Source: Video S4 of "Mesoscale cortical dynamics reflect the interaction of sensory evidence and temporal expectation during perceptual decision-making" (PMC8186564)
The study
Head-fixed mice watch a drifting grating whose speed fluctuates around 1 Hz and lick for a soy milk reward when they detect a sustained speed increase. Wide-field calcium imaging records bulk activity over the dorsal cortex, to separate stimulus processing from action execution.

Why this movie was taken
It maps activity around the speed change on hit trials, in which the mouse licked within about 2 s of the change. Trained transgenic mice (Camk2a-tTA; tetO-GCaMP6s) express the calcium indicator in excitatory cortical neurons. Maps are averages over trials (1,974 noisy hit trials; 6 mice), corrected for hemodynamic signals and for the pre-change baseline. Five panels, left to right: change to 1.25, 1.35, 1.5, 2 and 4 Hz (small to large). Colour is Z-scored fluorescence, blue (-2) through white (0) to red (2). Grey lines are Allen atlas area borders; areas are not labelled. The printed clock gives ms from change onset; imaging 25 Hz after correction; playback 0.5x. Scale bar 1 mm.

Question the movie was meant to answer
Does activity across the dorsal cortex change around a detected speed change, where and when, and does this depend on the size of the change?

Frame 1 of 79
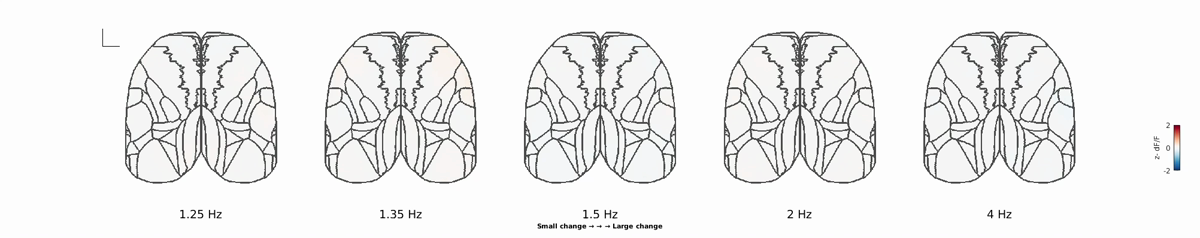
The excitatory neurons of the mouse dorsal cortex are at their reference level here, in the period before any response to the speed change. Each map spans both hemispheres: visual areas at the back, retrosplenial cortex along the posterior midline, somatosensory areas at the sides, and primary and secondary motor cortex in front. In other work, drifting gratings drive primary visual cortex through the thalamus, higher visual areas and frontal cortex receive that signal, and motor cortex helps plan and drive licking. GCaMP6s reports calcium entering as these neurons fire, pooled over many cells and their processes and smeared over hundreds of milliseconds, so spiking itself is faster than the maps.

All five maps sit near zero, with only a faint positive tint over the anterolateral cortex in the 1.35 Hz condition, probably residual trial-to-trial variation. Near zero does not mean silent: the mouse is already watching a fluctuating grating, and that ongoing activity has been subtracted as baseline. The matched maps give a common start for asking whether larger changes recruit visual cortex sooner or more strongly, and when activity spreads to motor areas. Because every trial ends in a lick, later activity will mix sensory evidence with action.

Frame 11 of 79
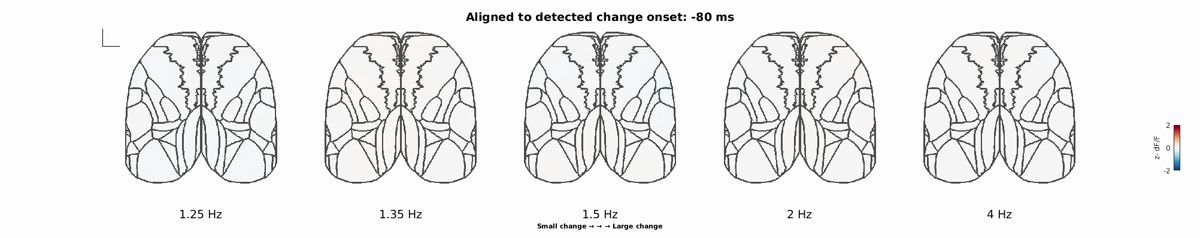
The dorsal cortex holds its pre-change state up to 80 ms before the speed change, with no sustained rise or fall in any area or condition. The excitatory neurons show no shared build-up in visual or motor cortex, so these averages give no sign that hits begin with a growing motor plan. A ramp locked to this moment should have left a slope even after baseline subtraction, whereas steady expectation, or preparation timed differently on each trial, would be subtracted or averaged away.

The faint signals over frontal and lateral somatosensory cortex in the 1.35 and 1.5 Hz conditions come and go and change sign within a few hundred milliseconds. This supports the earlier reading of residual variation, probably from spontaneous activity or small movements that averaging did not fully cancel. The five conditions still match, as expected while the mice have not yet seen the change that will distinguish them.

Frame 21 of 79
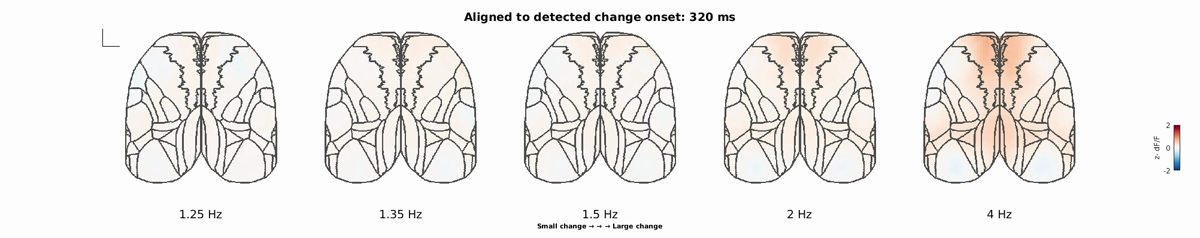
The excitatory neurons of secondary motor cortex and adjoining anterior cingulate cortex are now responding to the large speed change, more than any other region. At 4 Hz, the medial frontal signal is barely there at 200 ms, clear by 240 ms and about a third of the way up the scale at 320 ms, alongside weaker rises in anterior retrosplenial cortex and the higher visual areas in front of primary visual cortex. The 2 Hz response has a similar layout but lags by roughly 50 ms, while at smaller changes medial frontal cortex has only begun to move. Stronger evidence therefore seems to recruit frontal cortex sooner, although more consistent timing across trials could also sharpen the average.

Primary visual cortex answers first, but downward: its central part dips from about 160 ms at 4 Hz and slightly later and half as deep at 2 Hz, in both hemispheres. In this study's pulse-aligned maps, brief fast samples while mice withhold licking give the same dip and slow samples a rise, both by about 120 ms, so the dip is probably stimulus-driven; net inhibition or a poorer match to these cells' preferred speed could cause it.

Those fast samples also raise frontal cortex, weakly and from about 320 ms, so part of the frontal response is probably sensory evidence. Lick preparation probably adds the rest, and these maps cannot separate the two.

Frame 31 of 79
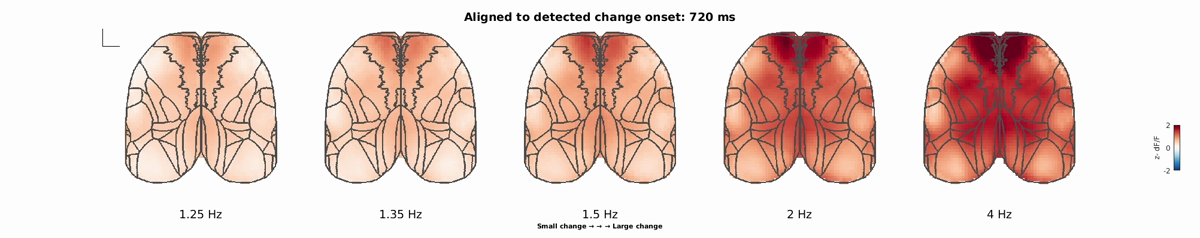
The excitatory neurons across nearly all of dorsal cortex are now active, and at 4 Hz the areas join in a quick, overlapping sequence. Anterior secondary motor and adjoining cingulate cortex stay in the lead, passing 0.5 Z near 300 ms, followed by anterior retrosplenial cortex about 30 ms later, and by primary motor, limb somatosensory and parietal-visual cortex about 70-110 ms later. Motor cortex is therefore not a late add-on: it starts rising with the parietal areas from about 320-360 ms and ahead of the posteromedial visual areas. From about 700 ms patches near the motor-limb border stand out, when the frontal signal has already exceeded the top of the scale.

The smaller changes recruit a similar pattern later and more slowly; 2 Hz trails 4 Hz by about 40 ms at first and about 120 ms by 720 ms. A lag that widens during the rise suggests more scattered reaction times. In this study's lick-aligned maps the frontal rise is nearly the same for every change size, so weaker averages here probably mean scattered timing rather than less activity per trial. The shared layout fits a detection-to-action process that includes lick preparation, movement feedback and arousal.

Central primary visual cortex reverses its dip by about 440 ms but, like lateral somatosensory and anterolateral motor cortex, remains comparatively weak. Its late rise may reflect feedback or arousal more than the stimulus.

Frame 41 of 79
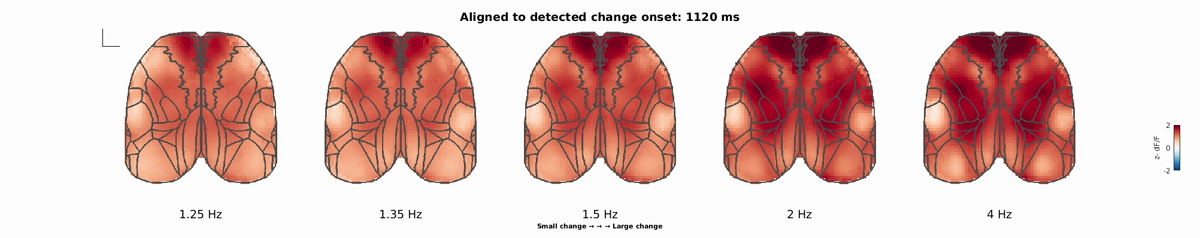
The excitatory neurons are now running the same frontal-to-sensorimotor sequence after smaller changes, while at 2 and 4 Hz the emphasis moves into sensorimotor cortex. At 1.5 Hz, medial secondary motor cortex keeps up the climb it began earlier and reaches the top of the scale near 1120 ms, with primary motor and limb somatosensory cortex rising in parallel a step behind. Its map at 1120 ms best resembles 2 Hz at about 840 ms; 1.35 and 1.25 Hz trail it by roughly 120 and 160 ms. This supports a shared process that weaker evidence triggers later.

At 2 and 4 Hz, frontal signal stays at the top of the scale, hiding any further rise. At 4 Hz, primary motor and limb somatosensory cortex level off from about 960 ms, while retrosplenial cortex and the posterior, lateral strip of secondary motor cortex ease, and lateral somatosensory cortex, probably the whisker region, falls from 0.7 to 0.5 Z. In this study's lick-aligned maps, posterior retrosplenial and whisker signals peak about 100 ms after lick onset and motor and limb cortex near 400 ms. The 4 Hz average has therefore probably passed its typical lick and entered the licking and reward phase, and the activation is not uniform arousal.

Primary visual cortex remains comparatively weak and at 4 Hz has stopped rising at about 0.7 Z, even though the fast grating drew the fastest frontal response.

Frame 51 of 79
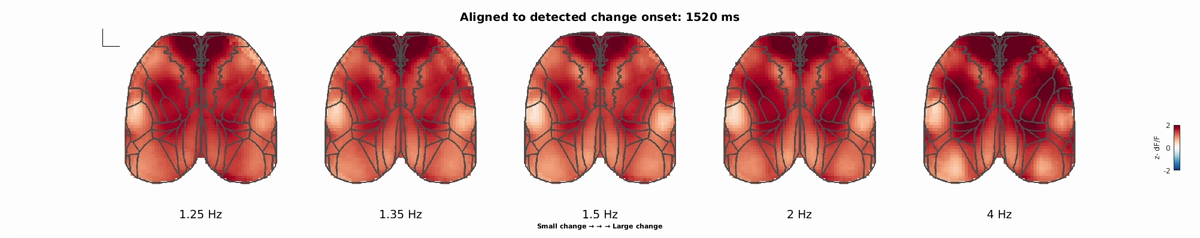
The excitatory neurons in the smallest-change trials now catch up, so sensorimotor cortex approaches a similar state whatever the size of the change. At 1.25 Hz, medial secondary motor and cingulate cortex climb steadily and reach the top of the scale by about 1360 ms. Primary motor, limb and trunk somatosensory cortex climb steadily with them, from about 1.2 Z to 1.65 Z, and draw level with 1.5 Hz. That favours delayed or more scattered detection over a weaker response per trial, although every trial here is a hit and some may be lucky licks.

At 2 and 4 Hz, frontal and sensorimotor signals stay high. Continued licking and slow GCaMP6s decay do not explain this well, because in this study's lick-aligned maps the frontal signal leaves the ceiling about 650-800 ms after the lick and halves by about 1400 ms, at every change size. At 4 Hz most licks are early and frame-to-frame noise has begun to grow, so early-lick trials have probably started leaving the average, letting late ones weigh more.

Central primary visual cortex now runs against change size, at about 1.2 Z for 1.25 Hz, 1.0 Z for the middle sizes and 0.7 Z for 4 Hz. Fast gratings probably hold it down, as in the early dip, although different mixes of reaction times could contribute. Probable whisker cortex stays weakest except at 4 Hz, where it roughly equals primary visual cortex.

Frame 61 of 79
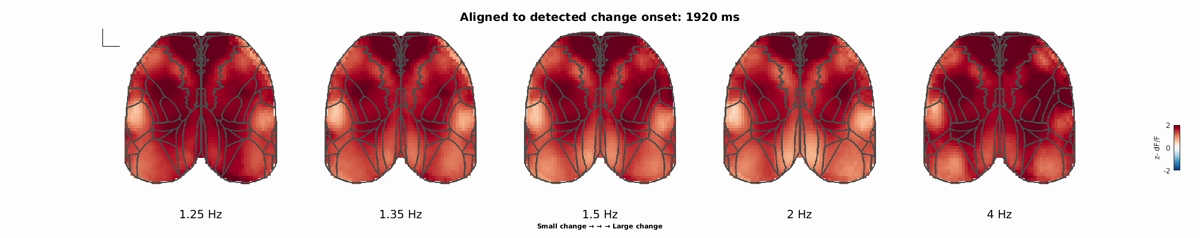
The excitatory neurons of sensorimotor cortex converge across change sizes, with primary motor cortex at 1.85-2 Z in every condition by 1920 ms. The 1.25 Hz condition keeps climbing and overtakes the others in retrosplenial and primary visual cortex, so its whole map resembles neither the 4 Hz map nor the 1.5 Hz map closely; 1.35 Hz is its nearest match. Late hits near the end of the 2 s window probably contribute, as more of these trials reach the lick.

At 2 Hz, retrosplenial cortex eases, its posterior part from 0.9 to below 0.8 Z, while frontal signal persists. At 4 Hz, central primary visual cortex dips in one hemisphere around 1600-1720 ms but rises in the other, so this is not a bilateral visual event. Both sides then rise, with motor, limb and lateral somatosensory cortex also strengthening, but whole-map jumps from one frame to the next are now about four times the pre-change level. This study's lick-aligned maps stay smooth after the lick and decline.

The 4 Hz rise is therefore probably a change in who is averaged: as early-lick trials drop out, fewer and later-licking trials remain. Renewed reward consumption or posture could add to it. Activity strength no longer follows change size, which tells us more about reaction times and behaviour after detection than about stimulus speed.

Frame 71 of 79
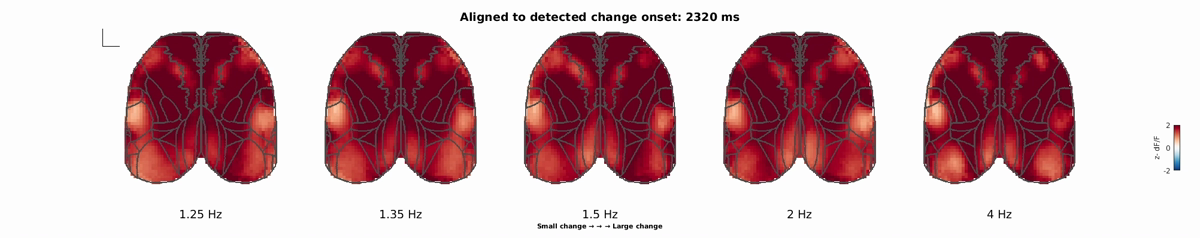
The excitatory neurons of sensorimotor cortex now reach the top of the scale after every change size. At 2 Hz, primary motor and limb somatosensory cortex jump between 2000 and 2040 ms and saturate by 2120-2200 ms; trunk, parietal and retrosplenial cortex follow. The 1.5 Hz map also jumps, between 2000 and 2080 ms, when retrosplenial and primary visual cortex each gain about 0.3 Z, while 1.35 Hz climbs more gradually and 1.25 Hz is nearly flat. At 4 Hz, retrosplenial and lateral somatosensory activity eases until about 2200 ms, then rebounds across the map by 2240 ms.

All these mice have probably licked by now. Jumps within one or two frames that involve many areas at once are too abrupt for slow GCaMP6s averaged over many variable trials. They are better explained by trials leaving the average, so that mostly late-lick trials remain, caught soon after their lick. The maps do resemble this study's lick-aligned maps about 300-500 ms after lick onset, and the convergence then says more about a shared licking and reward state than about stimulus speed.

Probable whisker cortex stays weakest in most conditions. Primary visual cortex reaches about 1.4-1.6 Z after the smaller changes and 2 Hz but only 1.1 Z at 4 Hz, where it is as weak as whisker cortex, so the engagement remains regionally selective.

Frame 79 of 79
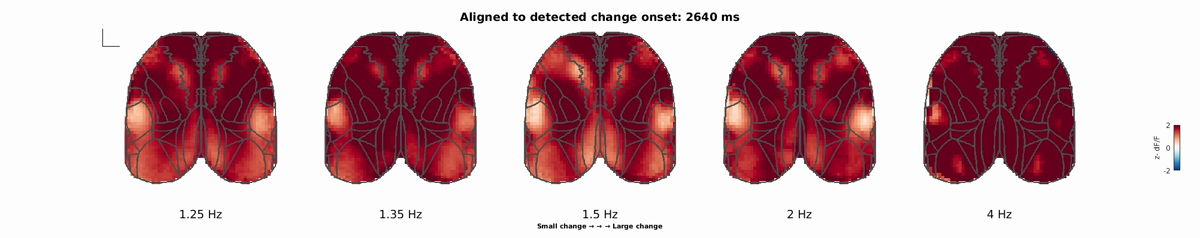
The excitatory neurons stay strongly active in medial frontal and sensorimotor cortex, but the convergence across change sizes in my last note does not last. At 4 Hz, retrosplenial and primary visual cortex rise sharply between 2360 and 2440 ms, and by 2640 ms about four-fifths of dorsal cortex is at the top of the scale, so regional selectivity is mostly lost there. The 1.5 Hz map eases in lateral secondary motor, whisker and retrosplenial cortex, 2 Hz climbs until about 2480 ms then eases, and 1.35 Hz stays high.

Licking, reward consumption and arousal probably drive activity in the trials still averaged, but they do not explain a steady ceiling: in this study's lick-aligned maps every area has faded substantially by 1.5 s after the lick. The stepwise 4 Hz rise, frame-to-frame jumps several times the pre-change level, an uneven lateral somatosensory signal between hemispheres and stray edge values all suggest that few, late-lick trials remain, so I would not read it as a second response to speed.

The firmer result is early: larger changes recruit medial frontal cortex sooner, roughly 100 ms before primary motor and limb cortex at 4 Hz, while central primary visual cortex first dips.

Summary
The excitatory neurons of mouse dorsal cortex engage in a quick, overlapping sequence as a stimulus change becomes a reported detection. Before the change, activity stays near baseline, with no appreciable shared build-up. At 4 Hz, central primary visual cortex dips slightly from about 160 ms, then medial secondary motor and adjoining cingulate cortex rise, clear by 240 ms. Retrosplenial cortex follows about 30 ms behind, and parietal-visual, primary motor and limb somatosensory cortex about 70-110 ms behind. The 2 Hz response trails by about 40 ms at first and 120 ms by 720 ms. Smaller changes recruit a similar layout more slowly: primary motor cortex passes 1.5 Z near 680 ms at 4 Hz, 840 ms at 2 Hz, 1170 ms at 1.5 Hz and 1320 ms at 1.25 Hz. Central primary visual and probable whisker cortex remain comparatively weak for most of the movie.

By 1920-2320 ms sensorimotor cortex is near or at the top of the scale in all conditions, and by 2640 ms almost all dorsal cortex is at 4 Hz. This late plateau is probably not sustained activity in the same trials. The study's lick-aligned maps (Video S5) fade smoothly after the lick, whereas these maps grow noisier and step, so early-lick trials have probably left the average.

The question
The movie answers the question partly. Activity clearly changes around detected speed increases: it is flat before the change (frames 1-15), dips in primary visual cortex at large changes (frames 17-22), rises first in medial frontal cortex (frames 18-21), then in sensorimotor cortex (frames 21-41). Change size clearly affects timing, with larger changes recruiting frontal cortex sooner (frames 21-41) and small changes catching up later (frames 51-61). Its effect on strength is unclear here, because variable reaction times flatten small-change averages and the scale saturates; in the lick-aligned maps frontal and motor responses are nearly equal across sizes, so most of the difference is probably timing. Late differences (frames 61-79) do not follow change size and should not be read as responses to speed. This movie alone cannot separate sensory evidence from action, since every trial is a hit and maps are not aligned to the lick.

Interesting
1. Central primary visual cortex dips at 2 and 4 Hz before or as frontal cortex rises (frames 17-22), and by frame 51 its level is lowest at 4 Hz and highest at 1.25 Hz. The study's brief fast samples lower it and slow samples raise it while mice withhold licking, so I am fairly sure the dip is stimulus-driven. The cause is open: in anaesthetised mice, V1 neurons preferred nearly 3 Hz at high contrast (PMC7477338), so simple loss of drive is not obvious, and net inhibition is possible. Two-photon imaging of excitatory and inhibitory cells, with the same speeds shown to passive mice, would test it.

2. Probable whisker cortex and parts of anterolateral motor cortex stay weaker than neighbouring areas (frames 41-71), although anterolateral motor cortex supports lick planning in other tasks (PMC8285666). In the lick-aligned maps, that weak anterolateral spot is near baseline 160 ms before the lick, when medial frontal cortex is already strongly active. Preparation may therefore be more medial here, though bulk signal could hide opposing cells. I am fairly sure of the pattern, not the explanation. Face and body video, and silencing each motor region, would help.

3. Retrosplenial cortex rises early, then its posterior part eases at 4 Hz (frame 41) and 2 Hz (frame 61) while frontal signal persists. In the lick-aligned maps it peaks soon after lick onset, mostly within about 160 ms, and then falls, so it may join detection, arousal or lick initiation more than sustained consumption. This is tentative; comparing hits, misses and reaction-time-matched trials, then silencing it briefly after the change, would test it.

